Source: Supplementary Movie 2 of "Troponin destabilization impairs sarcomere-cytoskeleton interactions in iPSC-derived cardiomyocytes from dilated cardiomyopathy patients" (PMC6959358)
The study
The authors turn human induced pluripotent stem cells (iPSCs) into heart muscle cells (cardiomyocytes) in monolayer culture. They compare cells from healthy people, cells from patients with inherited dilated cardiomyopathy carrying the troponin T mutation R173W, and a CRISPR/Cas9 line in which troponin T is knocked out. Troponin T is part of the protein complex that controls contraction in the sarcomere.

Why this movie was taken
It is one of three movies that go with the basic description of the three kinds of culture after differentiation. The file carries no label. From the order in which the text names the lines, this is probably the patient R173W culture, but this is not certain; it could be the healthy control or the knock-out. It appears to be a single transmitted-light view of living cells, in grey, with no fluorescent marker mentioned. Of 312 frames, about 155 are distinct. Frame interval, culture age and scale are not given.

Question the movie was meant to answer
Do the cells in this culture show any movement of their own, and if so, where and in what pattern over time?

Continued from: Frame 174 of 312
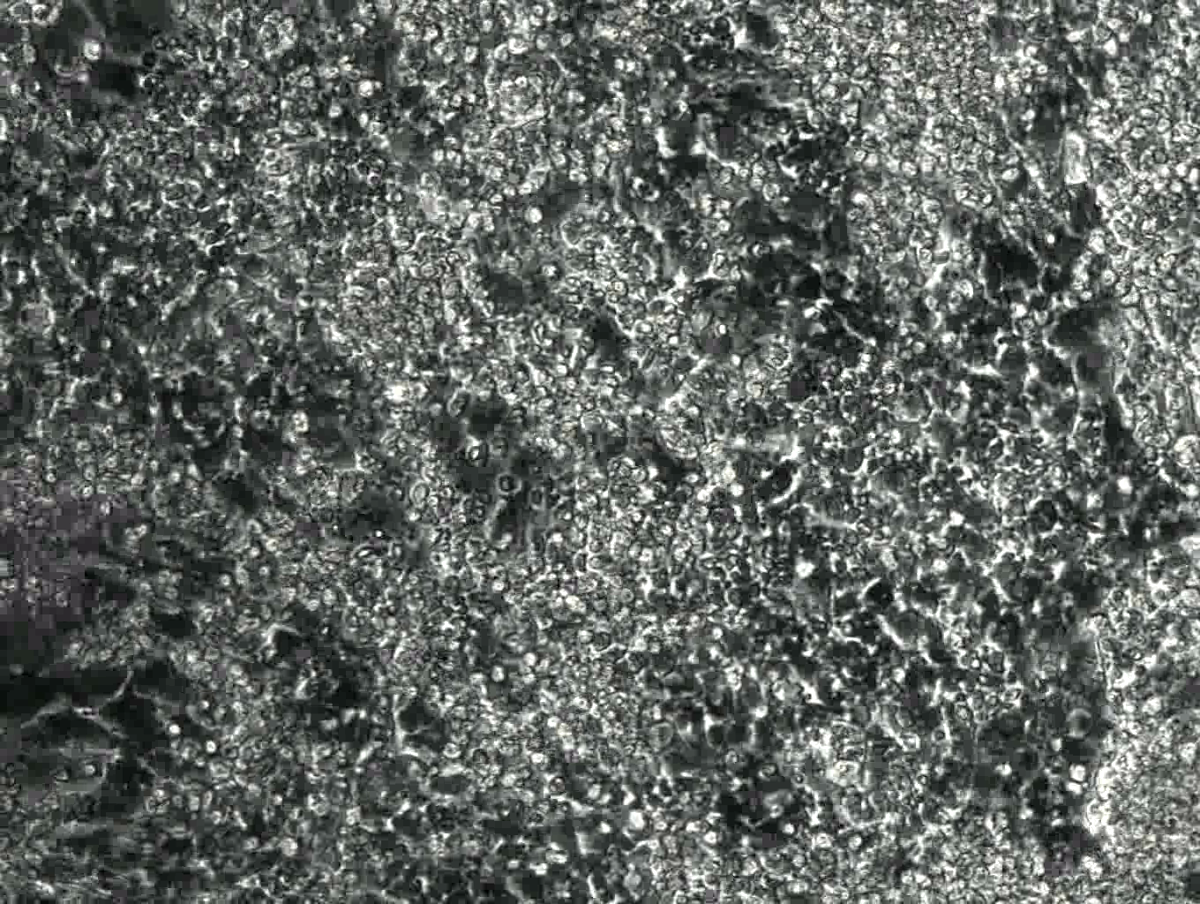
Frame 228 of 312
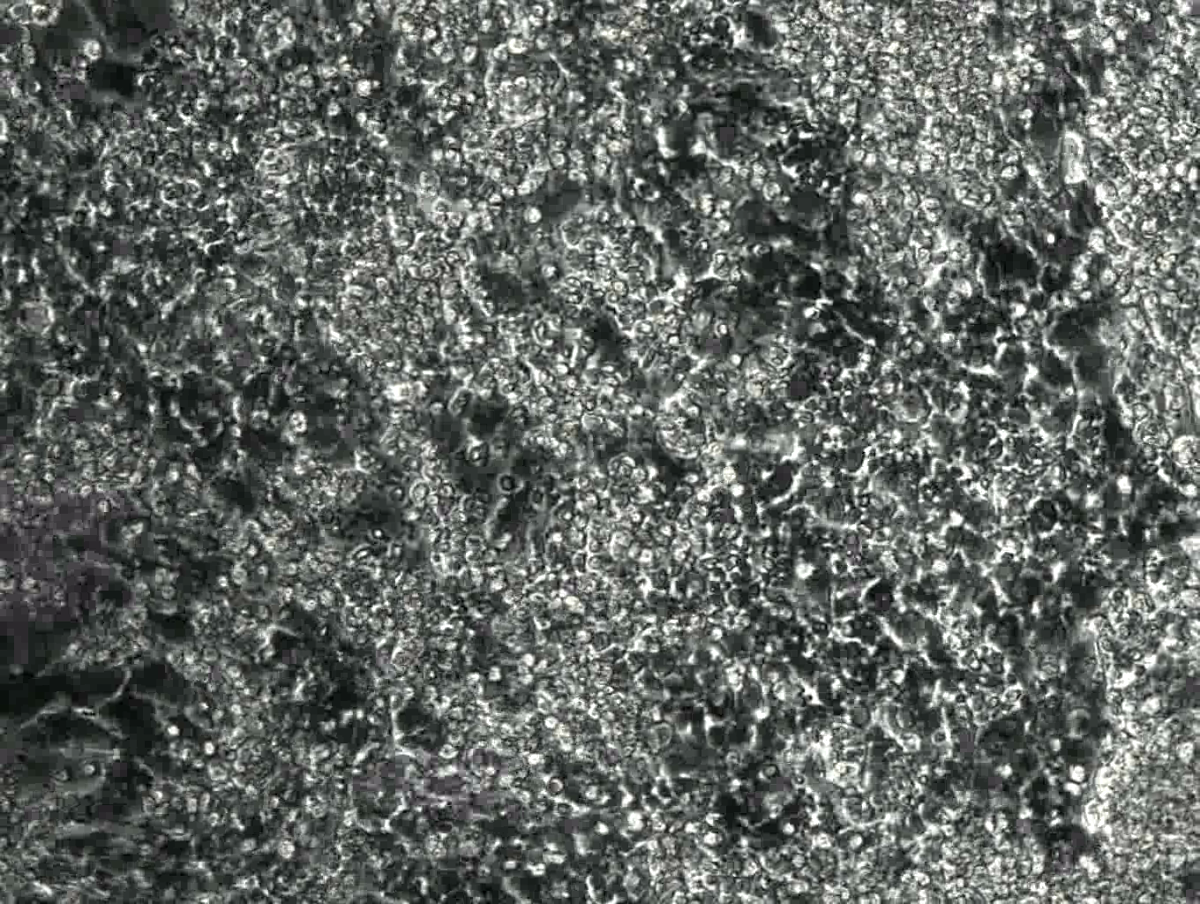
The sheet contracts three more times, from about frames 188, 206 and 225, and frame 228 lies near the peak of the third. The resting arrangement is the same each time, so comparing frames that fall at the same phase would show almost nothing; the displacement appears when rest and contraction are compared.

Regions do not simply move in and out. Round cells beside the large gap are first carried one way as a beat starts, then swing back past their resting place in the other direction while the left margin and the lower-right border reach full inward displacement, and only then settle. Shortening therefore seems to be staggered: early cells pull on quiet neighbours, then late and possibly stronger areas pull them back. Part of the contractile work thus stretches other cells and does not shorten the sheet as a whole.

No contracture or detachment develops: every region returns to its resting place, so cross-bridges switch off fully between beats. With the earlier movers leading again at frames 188 and 206, the sequence is stable. Whether it follows electrical conduction or differences in stiffness cannot be decided without voltage or calcium imaging.

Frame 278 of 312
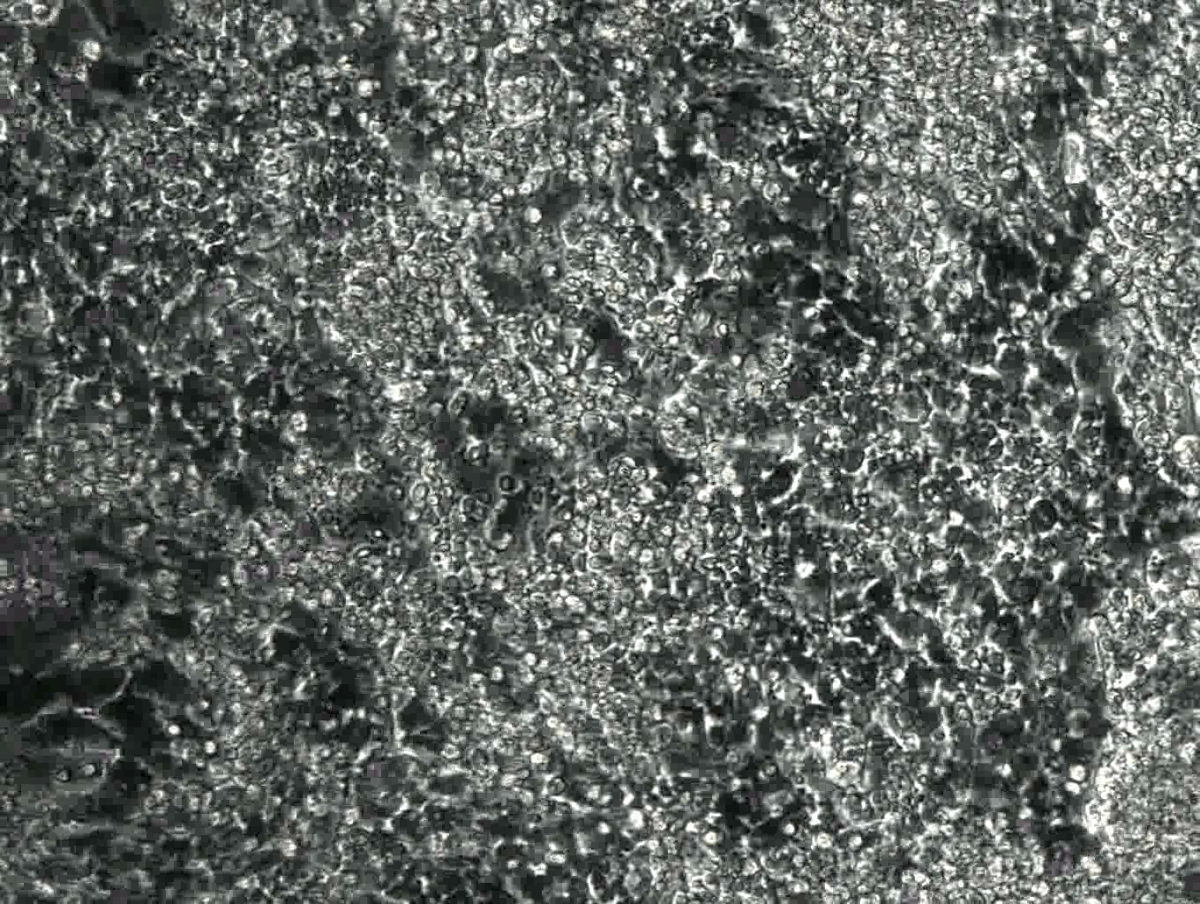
The sheet keeps its beat, with contractions beginning at about frames 242, 261 and 275, and frame 278 catches the third near its peak. A shortening phase and a slower relaxation can be told apart. From rest, the upper-left body and the lower-right border reach full displacement within about two to four frames; the way back takes roughly five to seven, followed by about six frames of rest.

That asymmetry is expected of heart muscle. Calcium release activates the thin filaments almost at once, whereas relaxation must wait for calcium to be pumped away, for cross-bridges to detach and for passive elements to pull the cells out again. The upper-left body returns smoothly, while cells in the upper right overshoot slightly before settling, probably because neighbours still under tension drag them.

Force is clearly strong enough to move neighbours: all parts of the field are carried along, and stroke size shows no fading. The beating is neither failing nor becoming irregular. Slow relaxation is reported in R173W cells (PMC9061684), but without a real frame interval or a matched control the relaxation seen here cannot be compared, so genotype stays undecided.

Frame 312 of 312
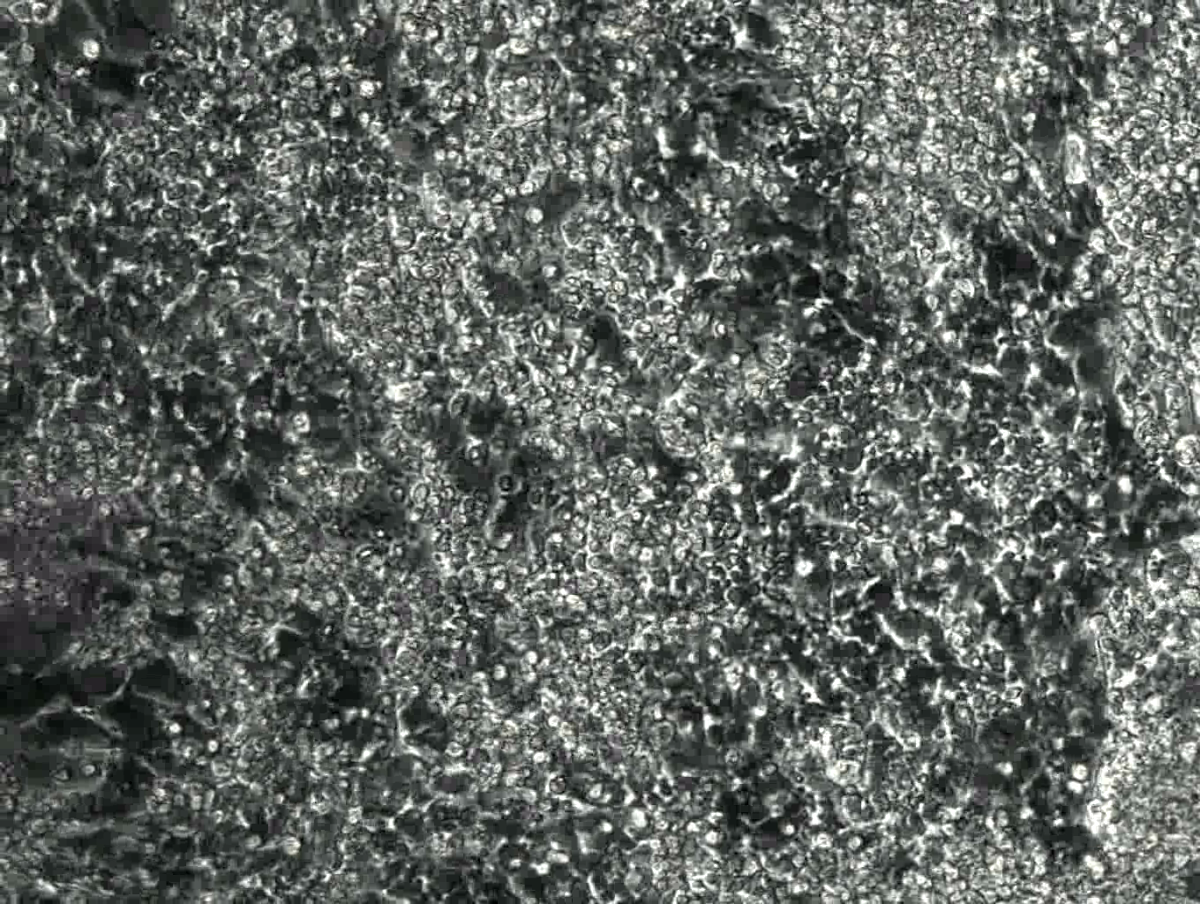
The sheet ends the recording still beating. One more full contraction begins at about frame 293, and another has just started at frame 311, so the last frame shows a sheet on its way to full contraction. The upper-right cells and the cells above the large gap have nearly completed their stroke, the upper-left body is close behind, and the lower-right border has gone a little over half its distance.

The two-sided inward pull first seen at frame 18 has recurred in every beat. In all, 18 contractions begin in the recording, besides the one in progress at the first frame, at one interval of about 17.4 frames. Stroke size and resting position barely change, so there is no sign of fatigue, contracture or arrhythmia in this short sample.

The culture is thus an attached, spontaneously and regularly beating sheet in which nearly all regions share one rhythm, some leading and some following. Cyclic force needs working calcium control of the thin filament, which argues against a complete troponin T knock-out. R173W cells can beat too, so deciding between patient and control would need force and calcium measurements alongside a matched control.

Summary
In iPSC-derived cardiomyocytes, each action potential raises calcium, and troponin lets myosin pull on actin; relaxation follows as calcium is cleared. Here a dense sheet, probably cardiomyocytes mixed with non-muscle cells, beats spontaneously and regularly through all 312 frames, without tearing or net remodelling.

The first frame catches a contraction in progress; the sheet recoils to rest by frame 11, and 18 more contractions begin between frames 18 and 311, about 17.4 frames apart. Every region moves. A typical stroke is about a seventh of a cell width, rising to more than half at the left margin above the large gap. Each beat rises in about two to four frames and relaxes in five to seven, then the sheet rests for about six. Cells return to the same places after every beat. Most of the later sampled frames fall within contractions, so comparing them with one another hides the movement. Calcium and sarcomeres are not seen.

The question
Yes. The cells move by themselves, across the whole field, with one regular rhythm. Frames 11–18 show it plainly: the upper-left and lower-right margins sit outward at rest and are pulled inward together in contraction, by about two fifths and a third of a cell width, while upper-right cells move the other way. The centre and the strands across the large gap move less, but with every beat. Compression patches accompany the beats; the encoder's full refreshes, every 36 frames, move no cells. At 25–30 frames per second, if playback is real time, the rate would be roughly 85–105 per minute. Supplementary Movie 1 beats too, about every 25.7 frames, whereas Supplementary Movie 3, tested the same way, is motionless and is thus the better candidate for the knock-out. Mouse hearts without troponin T do not contract (PMC2441440), and R173W cells can beat (PMC9061684), so this culture is probably not the knock-out; it could be patient or control.

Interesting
1. The sheet does not shorten evenly. In contraction the left margin and an area right of the centre draw together by a few per cent, while the lower centre is stretched by about 3–4 per cent. Stronger or richer muscle areas may pull on weaker or non-muscle ones, so little displacement need not mean little force. Confidence in the pattern is moderate, in the cause low. Traction-force microscopy with troponin T staining would test it.

2. The order within a beat repeats. The upper right and the lower centre are well into their stroke while the left margin has hardly moved, and some round cells near the large gap swing one way and then the other. Excitation may start near the early regions and spread through gap junctions, or the margins may simply be more heavily loaded. Confidence in the order is moderate, in a pacemaker low. Fast voltage or calcium imaging, with and without a gap-junction blocker, would separate these.

3. Strands across the large lower-left gap move by about a fifth of a cell width per beat, less than the sheet above them, and spring back. Anchored, probably non-muscle cells may act as springs that limit shortening and aid recoil. Confidence is moderate for the movement, low for cell identity. Cutting single strands with a laser and watching the recoil, with troponin T and fibroblast staining, would help.

